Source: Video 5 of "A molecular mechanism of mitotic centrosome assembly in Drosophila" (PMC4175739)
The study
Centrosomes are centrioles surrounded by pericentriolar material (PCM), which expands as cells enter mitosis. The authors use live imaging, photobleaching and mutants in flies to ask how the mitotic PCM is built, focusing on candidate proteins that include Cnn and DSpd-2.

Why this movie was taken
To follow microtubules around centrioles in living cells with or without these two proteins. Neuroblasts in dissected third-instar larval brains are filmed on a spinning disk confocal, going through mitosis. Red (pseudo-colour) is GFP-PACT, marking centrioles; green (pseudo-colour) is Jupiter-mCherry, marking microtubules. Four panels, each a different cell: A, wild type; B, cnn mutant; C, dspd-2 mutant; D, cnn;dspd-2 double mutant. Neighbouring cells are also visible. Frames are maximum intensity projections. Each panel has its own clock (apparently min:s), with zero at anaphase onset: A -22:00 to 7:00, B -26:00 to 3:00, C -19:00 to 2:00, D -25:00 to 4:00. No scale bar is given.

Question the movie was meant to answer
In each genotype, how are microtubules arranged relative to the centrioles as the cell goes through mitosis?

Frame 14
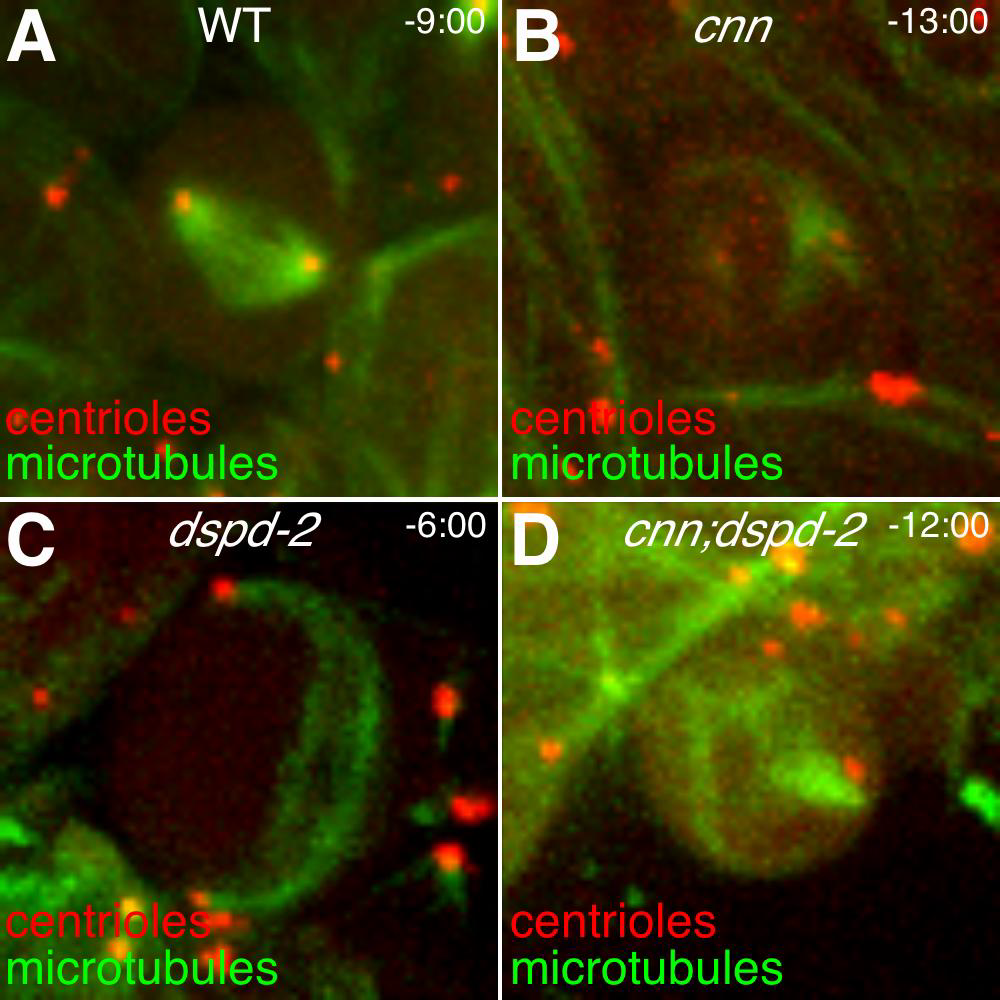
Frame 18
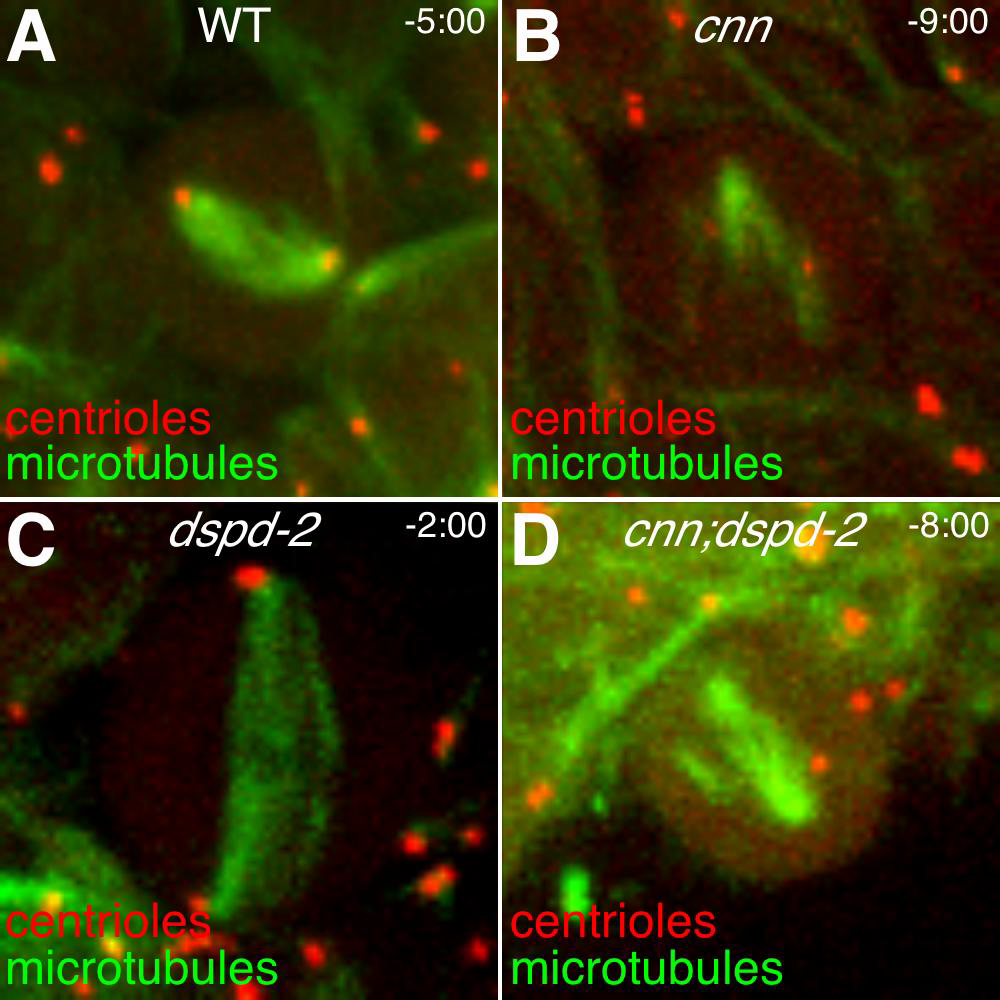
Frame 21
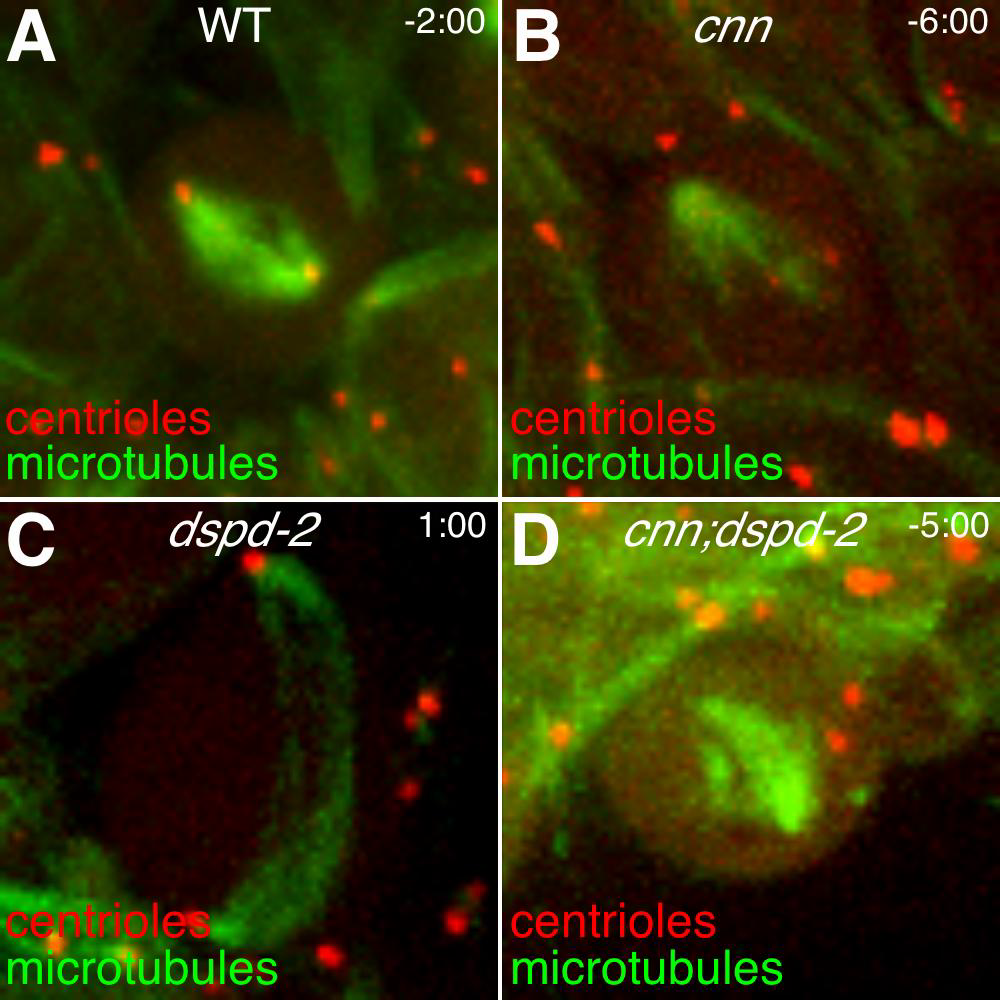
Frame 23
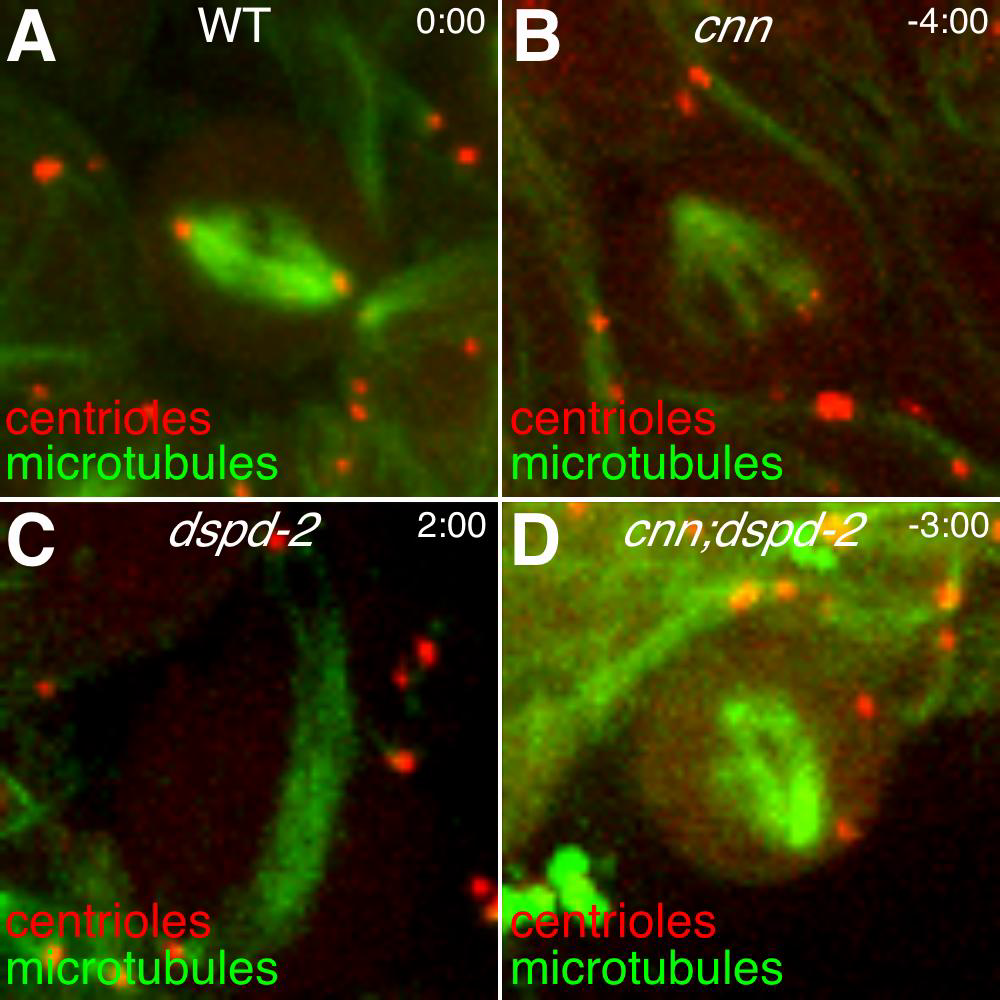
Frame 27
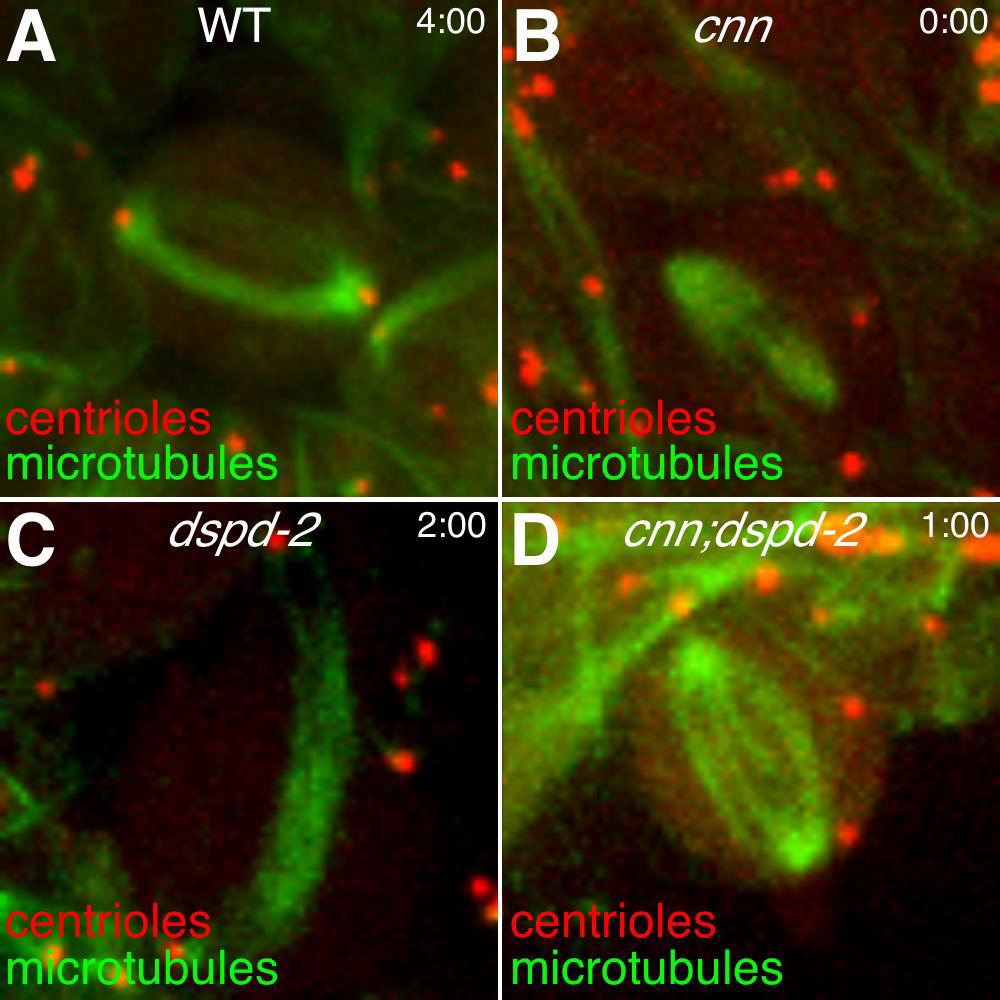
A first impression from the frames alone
Spindles with centriole-bearing poles bow; anaphase spindles without them are nearly straight. Seen in frames: the wild-type spindle is bowed to one side from about -9:00 and clearly bent in anaphase, and the dspd-2 spindle bows repeatedly. The cnn anaphase spindle and the double-mutant barrel and final rod are close to straight or symmetric. Inference: bowing therefore cannot be due only to weak asters, as the summary suggested for dspd-2. It may need poles held or pressed against a cortical site, so that sliding or growing microtubules compress the spindle, whereas centriole-free poles can move freely. Spindle length relative to the cell and sample flattening are alternatives.

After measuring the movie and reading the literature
Spindle bowing is clear in one cell
One of four filmed fly stem cells, a dspd-2 mutant, has a strongly bowed division spindle that straightens and bows again, but the normal cell's late 'bend' is mostly one brighter side of a nearly symmetric barrel, so the film does not show that spindles bow only when centrioles sit at their poles.

The test that would decide the cause, many cells in 3D with astral links cut or centrioles removed, cannot be run here. What follows is shape only, in four cells, one per genotype.

The first reader saw bowing only where centrioles sat at the poles. I straightened each spindle on its pole-to-pole line and measured how far its middle lies from that line.

One of four cells is strongly bowed: the dspd-2 mutant. Its middle lies about a third of the spindle length off axis five minutes before anaphase, 0.09 at one minute before, and 0.28 one minute after. Wider or narrower windows change the numbers but keep the order, and so does moving the uncertain lower pole by 20 pixels. After 2:00 the panel is frozen. Its centrioles lie near opposite ends of the cell, so a long spindle in limited space is plausible. That is inference: the correlation of chord with bow was not significant.

The wild-type cell is moderately lop-sided before anaphase, by about 0.12, and truly one-sided at 2:00-3:00. From 4:00 the eye follows one bright curved wall, while fainter fibres arc on the other side and the outline is centred to within 0.02. The late bend is therefore mainly unequal brightness.

The cnn and double-mutant anaphase spindles have near-zero net bow, as the reader said. But the double mutant is a barrel whose walls stand 0.10-0.20 off axis, as curved as the wild-type bright wall, and a centriole lies beside its lower pole. Symmetry rather than straightness separates it from wild type.

Closeness to the cortex does not sort the cells either. At -8:00 the wild-type left pole is about 20-30 pixels from the cell edge, so contact through short fibres is not excluded; but the double mutant's lower pole is similarly near at -1:00 without a net bow.

Ordinary variation could explain the wild-type contrast: 2 of 11 control neuroblasts in a CP190 study had curved spindles, against 5 of 8 mutants, where centrosomes also detached. That argues against a need for attached poles, though the gene differs. Mounting is uncertain, since brains were semi-squashed or whole.

The source paper counts asters and shows stills of these cells, including the curved dspd-2 arc, but I found no discussion of curvature. Its other movies cannot test it. What is left as new is a possible bow-straighten-bow sequence in a single dspd-2 cell.

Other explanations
First reader's rule, poles held or pressed at the cortex (about 10-15% as a general rule). For: C bows strongly with poles near the edge; WT is lop-sided; B and D are near zero; and the WT left pole at -8:00 is only about 20-30 px (0.13-0.2 L) from where red haze falls, so contact through short astral fibres is not excluded. The right-pole edge cannot be read from that profile because a neighbour adjoins. Against: D's lower pole lies a similar 20-30 px from the cell edge at -1:00 without net bow; D's walls curve as much as the WT bright wall; n=1 each; in cp190 neuroblasts curved spindles occur with detached centrosomes.

Cell-to-cell variation (about 60% sufficient for A versus B/D; overlaps with the main account). For: 2 of 11 control neuroblasts had curved spindles. Against: does not by itself account for C's size of bow.

Flattening or projection (about 30% as contributor). For: brains 'either semi-squashed under a coverslip or mounted whole', not stated per panel; projections only. Against: no simple prediction that C straightens and bows again.

Saturation, drift or duplicated frames: unlikely apart from C's frozen end.

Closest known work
Nearest: PMC4674064 (opened), CP190 linker deletion in larval neuroblasts: curved spindles in 5/8 mutant and 2/11 control cells, with centrosome detachment. Same: live larval neuroblasts, curved spindles, a low rate in controls. Differs: another gene; curvature accompanies detachment. The passage does not say whether the same cells had both, except S2/S3 movie captions, which name both. Left as new here: a possible bow-straighten-bow sequence in one dspd-2 cell.

PMC9235856 (opened, passages): HeLa spindles compressed end to end shorten and twist, with no detectable curvature change; this weighs slightly against simple compression, in other cells.

PMC9249821 (opened, passages): centrosome ablation in gently flattened fly brains; a method for the test; no bowing in the passages read.

PMC4544045 (opened, passages): neuroblast central spindle and furrow; no bow in the passages read.

PMC3375304 (abstract only): model of confined astral microtubules.

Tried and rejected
Pole rule as a sorting of four cells: rejected; WT net curvature nearly vanishes in late anaphase and D's walls curve as much. My own earlier statement that WT metaphase poles stand clear of the cortex: withdrawn as too strong; the left pole is 20-30 px from the edge and the right gap cannot be read from the profile. Chord-bow anticorrelation in C: not significant (p 0.09). Wide windows in B frames 29-30: unusable, they take in lettering. Dspd-2 after 2:00: frozen frame. Automatic tracking of C's lower pole failed in some frames, so it was hand-placed and then shifted 20 px to test. Positive control: the measure returns about 0.33 L in C, where the bow is obvious.

